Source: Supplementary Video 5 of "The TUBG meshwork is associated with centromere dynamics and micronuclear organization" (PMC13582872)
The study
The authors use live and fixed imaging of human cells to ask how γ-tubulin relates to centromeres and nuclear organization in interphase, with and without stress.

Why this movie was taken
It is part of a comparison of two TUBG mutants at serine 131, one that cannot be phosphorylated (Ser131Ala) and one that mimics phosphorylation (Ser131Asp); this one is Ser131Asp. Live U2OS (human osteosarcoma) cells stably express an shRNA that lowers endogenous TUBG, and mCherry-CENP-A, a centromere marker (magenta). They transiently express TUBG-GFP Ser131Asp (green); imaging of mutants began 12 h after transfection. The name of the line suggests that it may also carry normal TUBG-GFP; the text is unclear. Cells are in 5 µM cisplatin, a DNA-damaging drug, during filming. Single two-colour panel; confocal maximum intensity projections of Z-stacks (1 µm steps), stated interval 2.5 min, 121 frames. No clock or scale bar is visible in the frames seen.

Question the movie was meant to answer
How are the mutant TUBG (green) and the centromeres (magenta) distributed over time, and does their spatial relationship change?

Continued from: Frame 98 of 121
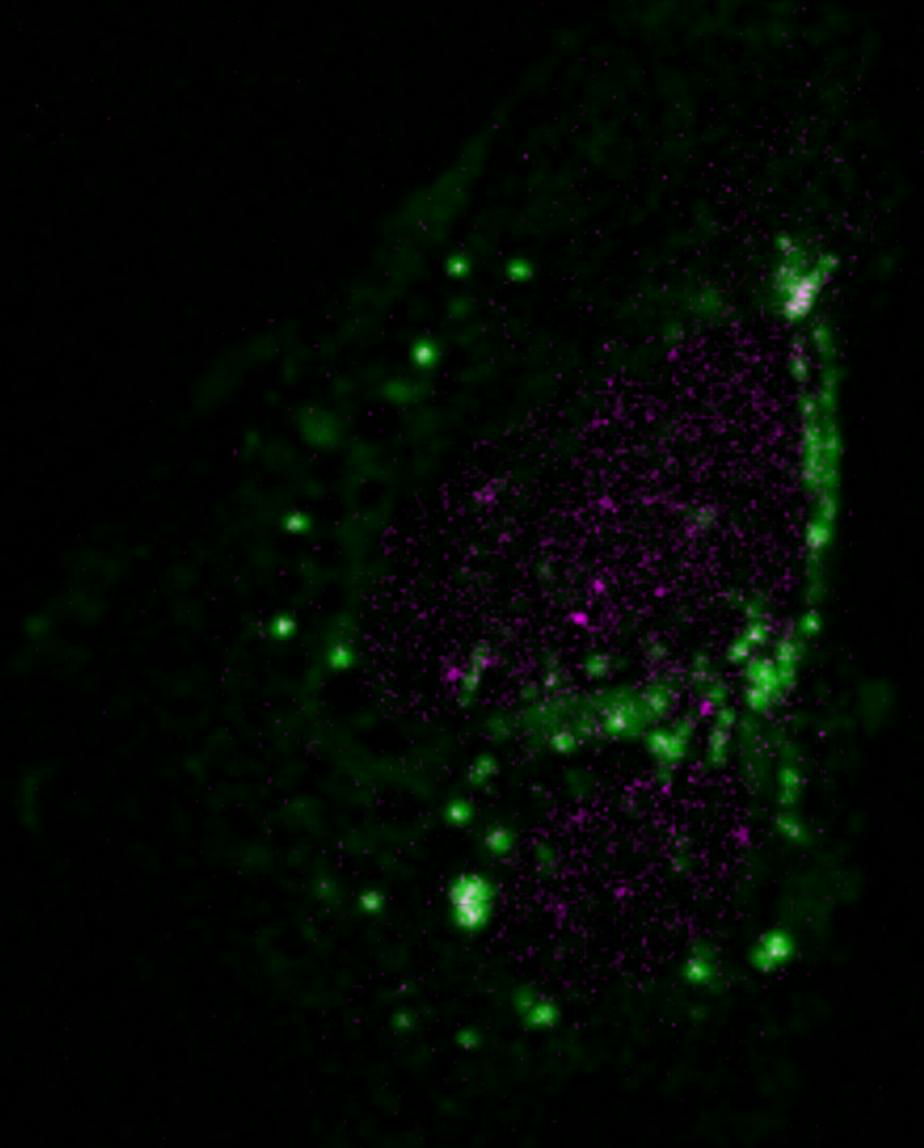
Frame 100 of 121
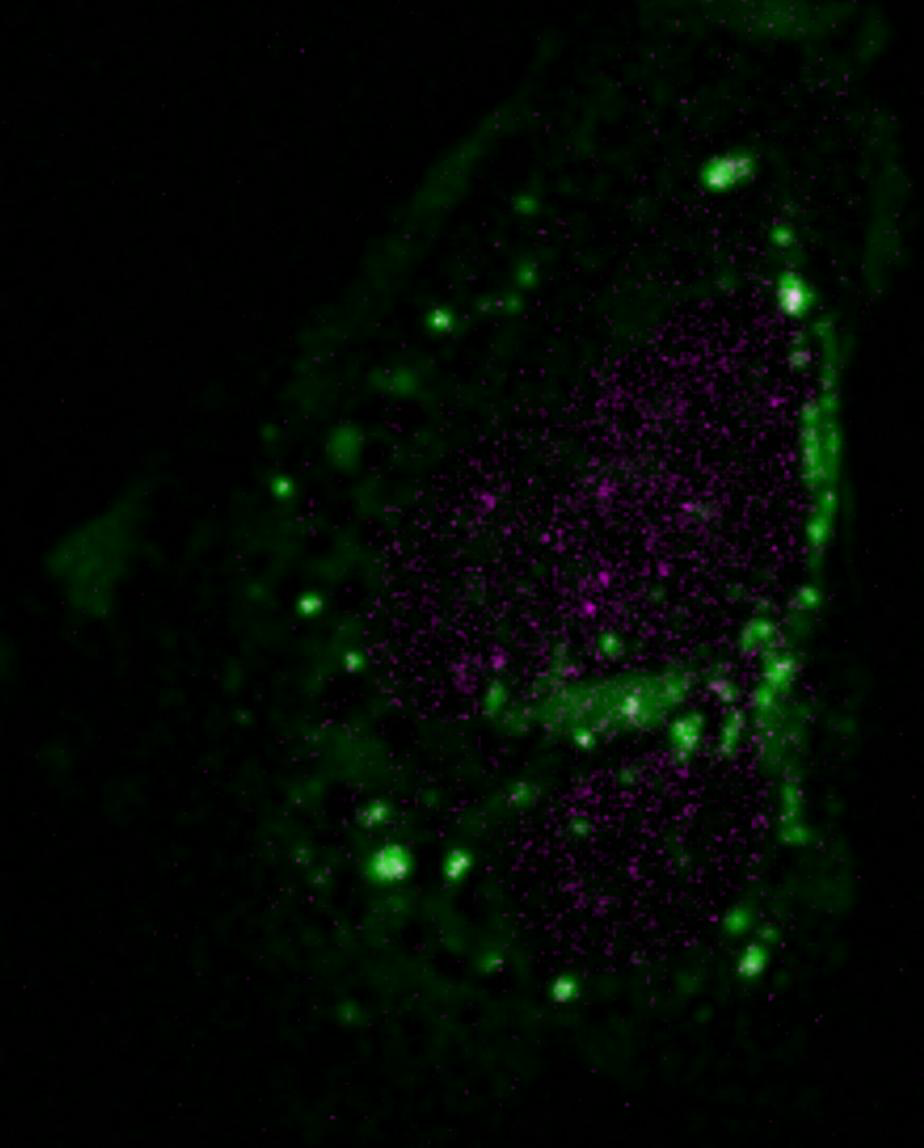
TUBG-GFP Ser131Asp foci in the cytoplasm disperse again, reversing the crowding around the lobe at frame 98. The large body beside the lobe rounds up by frame 99. At frame 100 a similar large body lies farther from the nucleus, with a smaller elongated one closer in. It may have split, or moved away as another focus took its place; the 2.5 min sampling cannot separate these. The branched cluster above the lateral strands resolves into separate foci, and another bright body appears ahead of the nucleus at frame 99 and moves on toward the upper margin. Its origin is unclear, but the mobility again suits vesicles or small assemblies.

Over the main nuclear body, the TUBG streak slips off its CENP-A neighbours toward the outer end of the indentation pool, ending that longer encounter. This weakens the case for attachment.

The strands and pool persist. The pool's end focus stays near the neck centromere, where a faint TUBG focus now partly overlaps the CENP-A signal, perhaps only in projection.

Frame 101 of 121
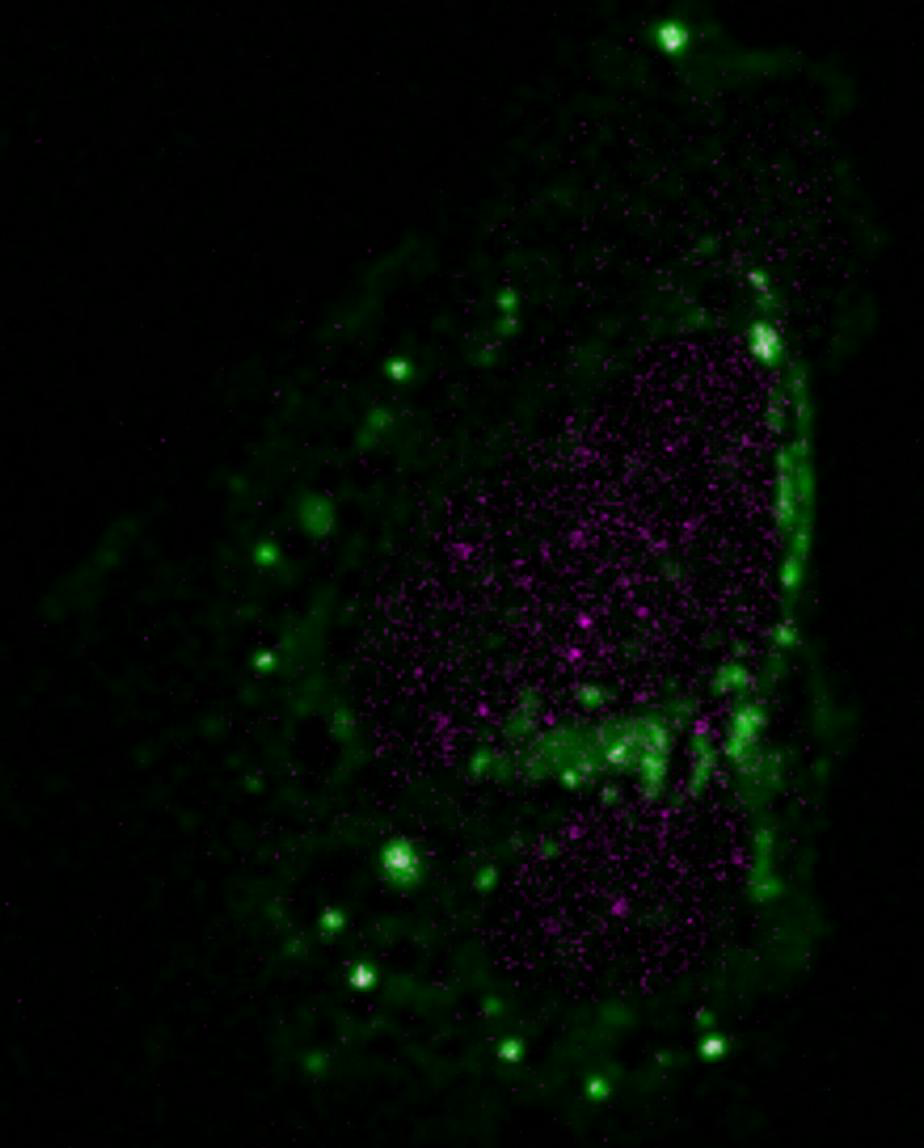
TUBG-GFP Ser131Asp again separates into anchored and mobile structures. Most of the cell shifts together by a similar amount, which may include stage drift, so only relative movements are informative. Against that shift, a bright focus ahead of the nucleus, probably the two-part body from frame 100, reaches the upper margin within one interval, too directed for the common movement and suggestive of transport. Beside the lobe, the large body moves closer to the indentation, while smaller foci around it rearrange too much to match with confidence.

At the neck, the separate cluster now adjoins the indentation pool, giving that end a hooked arm; docking, local spreading or superposition could all explain this. The faint TUBG overlap with the neck CENP-A focus has gone. That centromere lies clear, just beyond the tip of a neighbouring TUBG bar, so the overlap was brief and shows no stable attachment. Over the main body, centromeres keep their spacing, and the lateral strands persist.

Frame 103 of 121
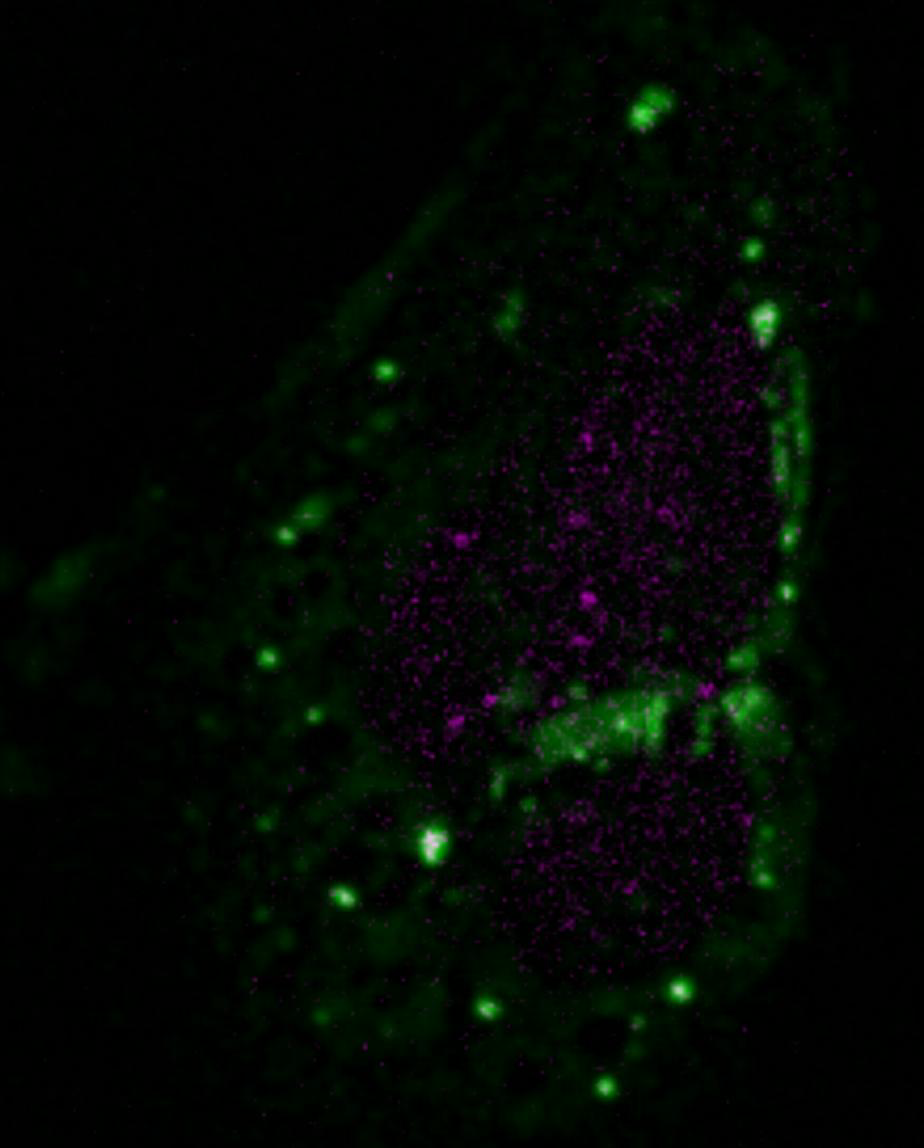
TUBG-GFP Ser131Asp assemblies at the neck are tidying into smoother outlines while mobile cytoplasmic bodies reverse direction and regroup. The pool in the indentation becomes a better-defined bar, although it neither shrinks nor brightens much, so this looks more like rearrangement than condensation. The elongated cluster on the far side of the neck broadens and rounds up by frame 103. The neck CENP-A focus stays at the tip of the small bar between them, moving with the neck. Continued proximity without merging still suits shared confinement.

The bright body that reached the upper margin turns back toward the nucleus and appears two-part by frame 103, suggesting bidirectional transport or a tethered pair. Beside the lobe, the large body elongates at frame 102 as one of two nearby foci disappears from its earlier place. That focus may have joined it, possibly bringing the stronger mCherry-channel signal, though rotation could also contribute.

Over the main nucleus, the TUBG focus at the pool's edge dims while neighbouring centromeres persist, again showing no stable attachment.

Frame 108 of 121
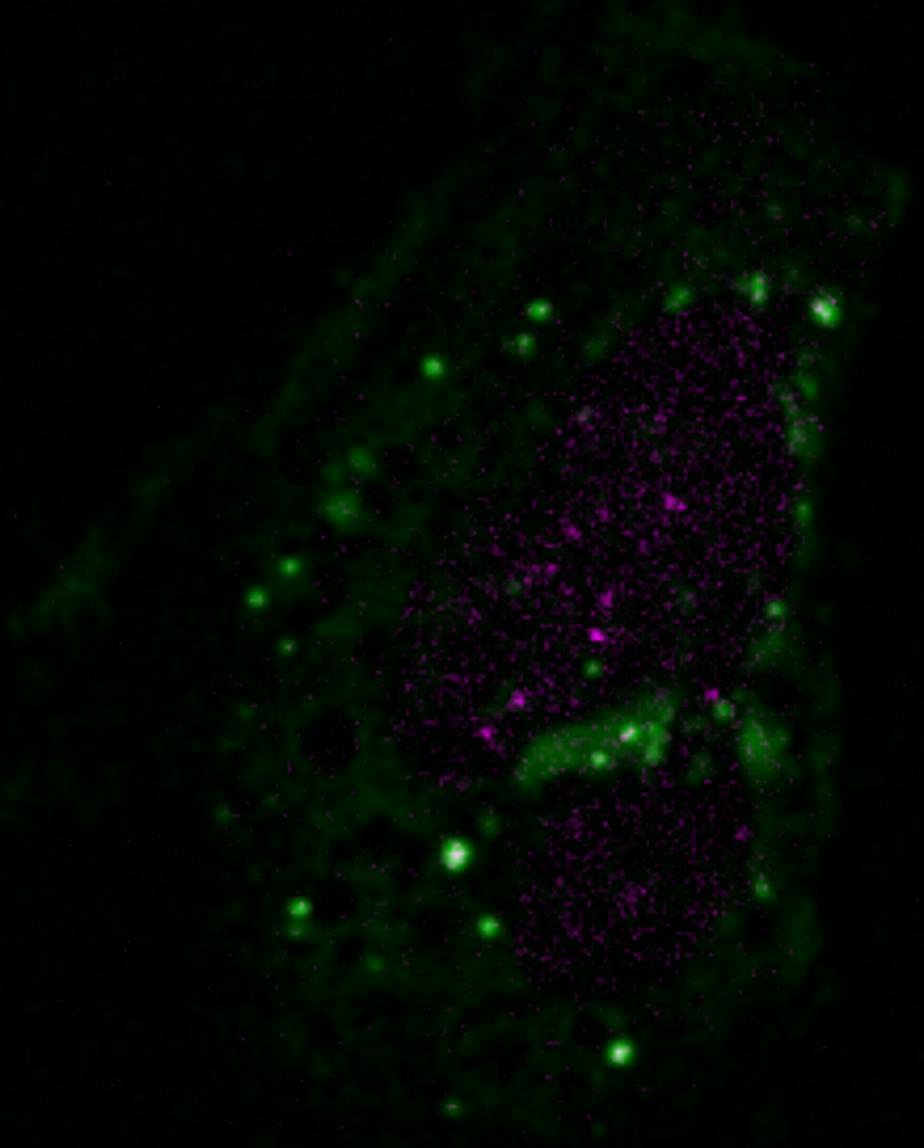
The TUBG-GFP Ser131Asp lateral strands are breaking up: the paired, beaded lines are already dimming at frame 104, only a short pair is left at 105 to 106, and dimmer, separate patches remain by 108. Their linear signal is by then well under half its strongest level around frames 89 to 92. At the neck, the far-side cluster loses its foci and much of its area, becoming a smooth patch of similar brightness, and the small bar gives way to faint spots. Disassembly or unfolding membrane could explain these losses, as could movement out of the imaged volume. The indentation pool is more durable: it loses its trailing outer fragments but keeps its bright foci, now as a compact bar.

Small foci remain mobile. They leave the upper margin and gather around the nucleus's front by frames 107 to 108. Beside the lobe, the large body rounds up by 105 and stays round, renewing the case for fusion.

Over the main nucleus, a TUBG focus separates from the pool and nears a CENP-A focus at 107 to 108 without touching it. At the outer end, a TUBG patch briefly overlaps another centromere at 106. The neck centromere stays beside a TUBG focus although the bar has gone, so their proximity does not depend on that structure.

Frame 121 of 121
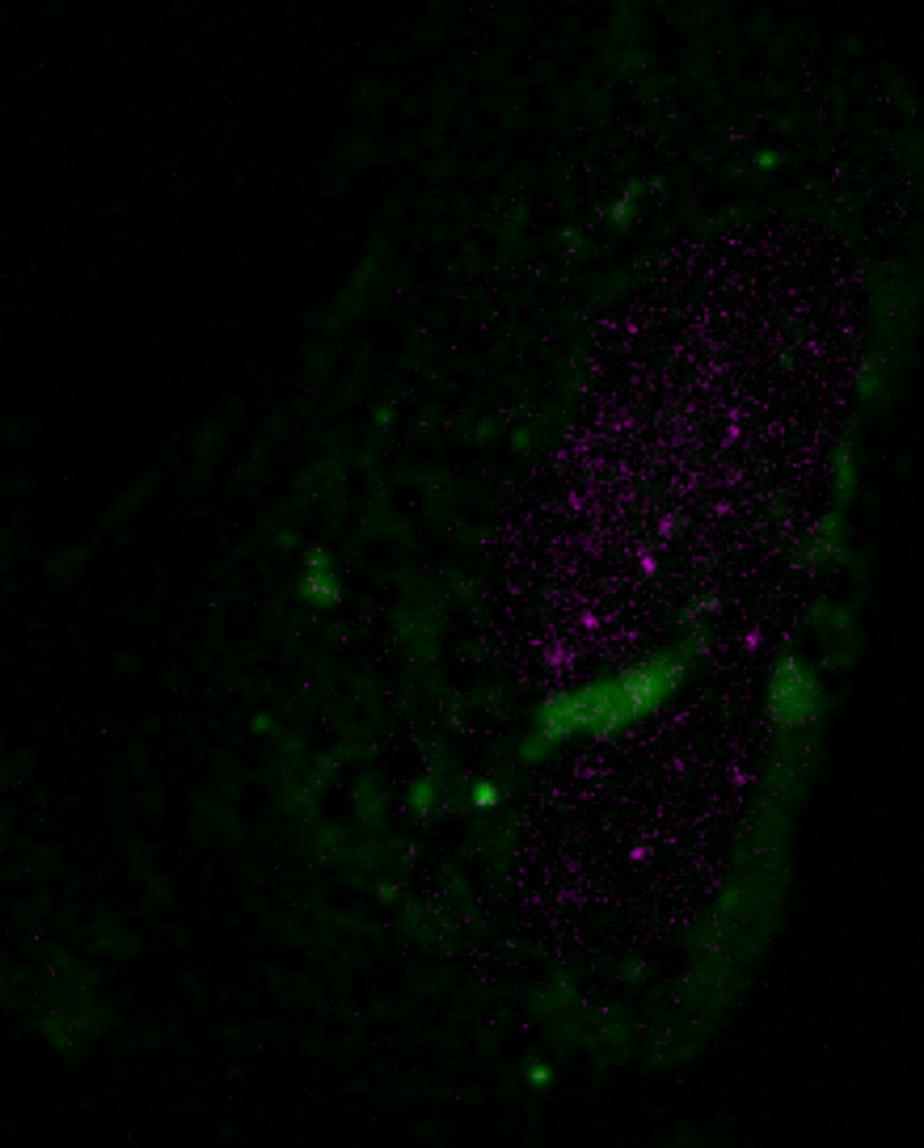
TUBG-GFP Ser131Asp foci are disappearing and the smoother cytoplasmic pools are what remain. Inside the indentation, the secondary focus fades by frame 110 and the dominant one after 115, leaving an even bar of nearly unchanged average brightness. This weakens the pair's case as centrosomes, which should persist. Foci elsewhere also become fewer and dimmer, and a smooth band forms along the lobe's outer side from about frame 114. Dispersal into soluble protein should raise the diffuse signal, yet that falls slightly too, so loss of vesicles, bleaching or foci leaving the imaged volume must contribute, although centromeres stay sharp.

The large body beside the lobe dims but survives. It looks two-part at frames 109, 112 and 115 and round in between, as if foci dock and leave or its parts rotate. The second focus level with it at 117 was probably a separate one arriving from below, since the focus there vanishes in the same interval. The far-side neck patch persists.

The TUBG focus beside the neck CENP-A fades by 119 while the centromere remains, as does the one over the main nucleus by 115. The cell ends in interphase with centromeres carried by its bilobed nucleus and no stable TUBG attachment shown.

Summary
This U2OS cell stays in interphase for about 5 h in cisplatin. Its CENP-A-marked centromeres are embedded in chromatin and move mainly with the nucleus, which stretches into two lobes rapidly, between about 10 and 20 min, and remains indented as the cell repolarizes (about 110–150 min).

TUBG-GFP Ser131Asp starts as weak, mostly cytoplasmic patches. Compact foci appear from about 55 min, and a pool in the nuclear indentation consolidates by 150 min, then spreads into a bar by 163 min. Along one side of the cell, a short segment at about 150 min becomes a beaded line by 163 min, with parallel strands at about 170–178 min and again from about 208 min. The strands are strongest around 220–228 min, dim from about 258 min and are separate patches by 268 min. Meanwhile, small foci cluster, separate and reverse direction, probably as vesicles or assemblies carried along the cytoskeleton. By 300 min foci are fewer, and TUBG lies mainly in smooth pools in the indentation and beside the lobe. Rising transient expression, cisplatin and the mutation could each contribute; this movie cannot separate them.

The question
The movie answers partly. TUBG Ser131Asp redistributes from patches to foci, strands and then smooth pools (frames 1, 76, 92, 98, 121), while centromeres remain separate nuclear foci carried by chromatin. Their spatial relationship changes through passing encounters: a TUBG patch coincides with one centromere at frame 35 and has passed it by 36, another focus overlies the lobe centromere at frames 76–77 on its way across the lobe, and a pair stays near centromeres during frames 94–98 but has slipped away by frame 100. The neck centromere keeps TUBG nearby for longest, with partial overlap only at frames 99–100. Its distance to the pool's end focus nearly doubles and recovers. No stable association is shown, but projections cannot exclude brief contact or weak nuclear TUBG. In the companion Ser131Ala movie, one cell makes small foci around the nucleus but no comparable strands in the frames sampled; one cell of each cannot establish an effect of phosphomimicry, which needs more cells, wild-type and untreated comparisons.

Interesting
TUBG strands assemble and disappear within about two hours. They could be γ-tubules, the polar cytosolic γ-tubulin filaments described in other work [PMC6123723], material along cytoskeletal bundles or a membrane fold. The appearance and loss are clear, their identity is not. Membrane, microtubule and actin dyes, with unprojected stacks and photobleaching, could distinguish these.

Several extranuclear TUBG bodies also show mCherry-channel signal, and the largest repeatedly changes between one and two parts. Foci of similar TUBG brightness differ severalfold in mCherry, so simple bleed-through is unlikely to explain it alone. They may be lysosome-like vesicles or aggregates; I am moderately confident that they are not centromeres. Single-colour controls, LAMP1 labelling and faster three-dimensional imaging would test this.

The indentation pool outlasts its foci at nearly constant average brightness and follows the deforming nucleus. It could be a perinuclear organizing region, or protein filling a confined space. Persistence is well supported, function is speculative. Centrin, pericentrin and lamin markers, with soluble GFP as a volume control, would separate these; microtubule or actomyosin inhibition would test what shapes the nucleus.

